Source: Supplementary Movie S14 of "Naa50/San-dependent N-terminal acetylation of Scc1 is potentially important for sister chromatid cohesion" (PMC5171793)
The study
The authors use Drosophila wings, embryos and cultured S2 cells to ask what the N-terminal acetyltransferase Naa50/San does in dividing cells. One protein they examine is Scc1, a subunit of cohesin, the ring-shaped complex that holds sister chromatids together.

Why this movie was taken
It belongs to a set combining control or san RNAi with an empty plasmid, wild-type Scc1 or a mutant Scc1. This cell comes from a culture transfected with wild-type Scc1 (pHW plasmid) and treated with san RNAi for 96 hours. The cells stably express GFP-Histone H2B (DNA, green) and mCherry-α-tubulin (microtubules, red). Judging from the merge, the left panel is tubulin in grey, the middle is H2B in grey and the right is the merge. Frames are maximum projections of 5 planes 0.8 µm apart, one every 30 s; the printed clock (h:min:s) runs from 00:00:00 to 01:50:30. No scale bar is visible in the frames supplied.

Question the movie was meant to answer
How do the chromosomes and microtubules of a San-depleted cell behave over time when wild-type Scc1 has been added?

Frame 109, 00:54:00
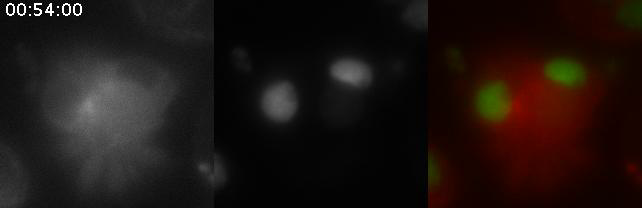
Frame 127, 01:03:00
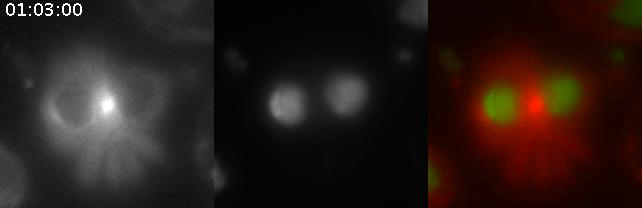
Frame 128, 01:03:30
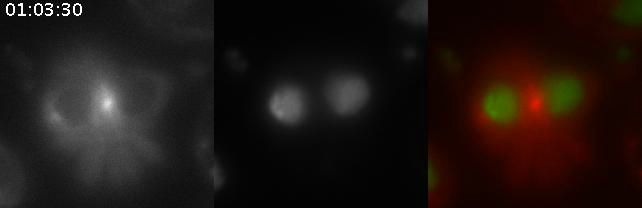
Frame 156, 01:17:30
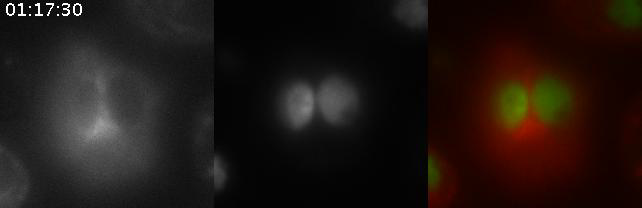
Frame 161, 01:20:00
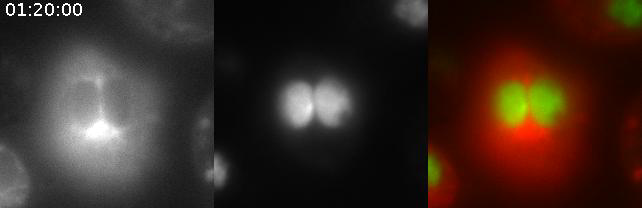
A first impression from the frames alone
A compact chromatin patch seems to travel round the nucleus with the centrosome, suggesting that the nucleus rolls. Seen: at frames 127-128 the brighter H2B patches lie at the outer edge of this nucleus, near the outer tubulin spot. At frame 133 the patch is lower and more central. By frames 139-146 a bright H2B crescent faces the central focus, beside the tubulin spot that has just arrived there. The notes read the spot as sliding across the nucleus. The parallel shift in H2B instead suggests that the two turned together by up to about half a turn in several minutes. Established: pericentric heterochromatin can stay oriented toward the spindle-pole side after mitosis, and centrosomes can be anchored to the envelope. Inference: the centrosome drags heterochromatin through an envelope link. Rolling nuclei could then bring centrosomes together.

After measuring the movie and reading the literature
One daughter nucleus rolls as a spot passes
In one fly cell that ends up with two nuclei, one newly formed nucleus turns by at least about 75 degrees in six minutes while a bright microtubule spot passes across its face in the same direction, but the two are not shown to be locked together and three other nuclei did not clearly repeat it.

What is missing comes first. The first reader's idea, that a centrosome drags heterochromatin so that the nucleus rolls, needs a centriole marker, a centromere or heterochromatin marker, full depth, and removal of dynein or envelope linkers. None is available: the one movie with centromeres, S5, goes out of focus after mitosis. The clear case is one nucleus of four followed.

In that nucleus the chromatin motion is real. A bright H2B stripe leaves the outer edge, passes over the middle and settles as a crescent facing the sister nucleus. It moves smoothly from -0.66 to +0.34 nuclear radii between frames 128 and 142, draws one line in a kymograph and gains contrast on the way. Fitted as a textured sphere, the nucleus turns about 75 degrees in six minutes (frames 128-140), or about 100 if weaker early frames are included; the settled nucleus gives almost none. That is a quarter to a third of a turn, not half. Two cautions: the same fit is unstable in other nuclei, and the dark region does not serve as a second moving landmark.

A tubulin spot waits at the outer lower edge until frame 131, is faint over the nucleus at 133-136, and appears on the inner side at 137 before joining the central focus. It goes the same way at overlapping times. It is not demonstrably fixed to the chromatin: between frames 131 and 137 it turns about 88 degrees against 30-48 for H2B, step sizes correlate at only 0.40, and tracking fails where the spot is faintest.

Control S1 shows that the spot's journey needs neither san RNAi nor added Scc1: both spots travel from outer to inner side. A chromatin shift follows later in one of the two nuclei, with little texture. S7, S11 and S13 give no clear repeat. In S14's right nucleus the late bright patch faces away from the tubulin focus.

I conclude that this nucleus most likely rolled while the spot moved inward. A loose link and simple friction with slip remain open, with slip slightly ahead. Specific dragging of heterochromatin is unnecessary.

The source paper does not discuss this; Figure 7 stops at anaphase. Centriole travel along the envelope toward the bridge is published in mammalian cells (PMC2893098). What is left as new is the accompanying nuclear turn, seen once.

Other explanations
1) The spot is pulled along the envelope toward the midzone while friction or shared cytoplasmic flow turns the nucleus partly with it (slip). For: spot faster than H2B in S14; in control S1 right the spot crosses at frames 68-71 and the H2B dipole changes over 71-82. Untested mechanism. About 45%, somewhat ahead of a link. 2) Independent, coincident movements of nucleus and spot: 1 clear case in 4 nuclei cannot exclude it; about 10%. 3) Two patches alternating in focus. For: the stack spans only about 3.2 micrometres. Against: one continuous stripe, no contrast dip. About 8%. 4) Chromatin redistribution or decondensation in a non-rotating nucleus. For: texture strengthens in early G1 (SD 0.07 to 0.20) and the dark region is not a co-moving landmark. Against: smooth patch crossing and the rotation fit. About 10%. 5) Whole cell turning. Against: right nucleus and central focus keep their places. Under 5%. Separately, the spot at 137 may be a new spot rather than the outer one (about 15%): only faint diffuse signal links them at 133-136.

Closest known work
Nearest paper opened: PMC2893098 (keyword passages). Centrioles in HeLa, MCF 10A and KP-7.7 cells migrate from the cell pole along the nuclear envelope, usually one way toward the intercellular bridge (44-75% of cells). Same: post-mitotic pole-to-bridge travel along the envelope. Left as new: the turn of the nucleus during that travel, in 1 Drosophila nucleus; the passages read mention no nuclear rotation. Not opened, abstract only: PMC10791920 (LINC positions centrosomes on the prophase nucleus), PMC2850381 (BICD2-dynein tethering in G2), PMC13510849 (Dictyostelium centrosome linked through the envelope to clustered centromeres). From memory, not found by my searches and not tested: microtubule/dynein-driven nuclear rotation in Drosophila germline cysts and in cultured mammalian cells.

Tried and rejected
Focus switch of two patches and whole-cell rotation (both disfavoured, not formally excluded without z data). H2B dipole as a clean replicate in S1: r = 0.34 in x (left) and 0.75 (right), H2B later than the spot; in S1 left the dipole turns inward but returns to about zero by frame 82. Sphere fits in S1 and in the S14 right nucleus are unstable and often hit the 60 degree limit, so they are not used as support or as a negative control. Dark void as a second landmark: not supported. Automatic spot tracking failed at 133-135, so the lag is not timed precisely. S5, the ideal centromere test, is out of focus after mitosis.

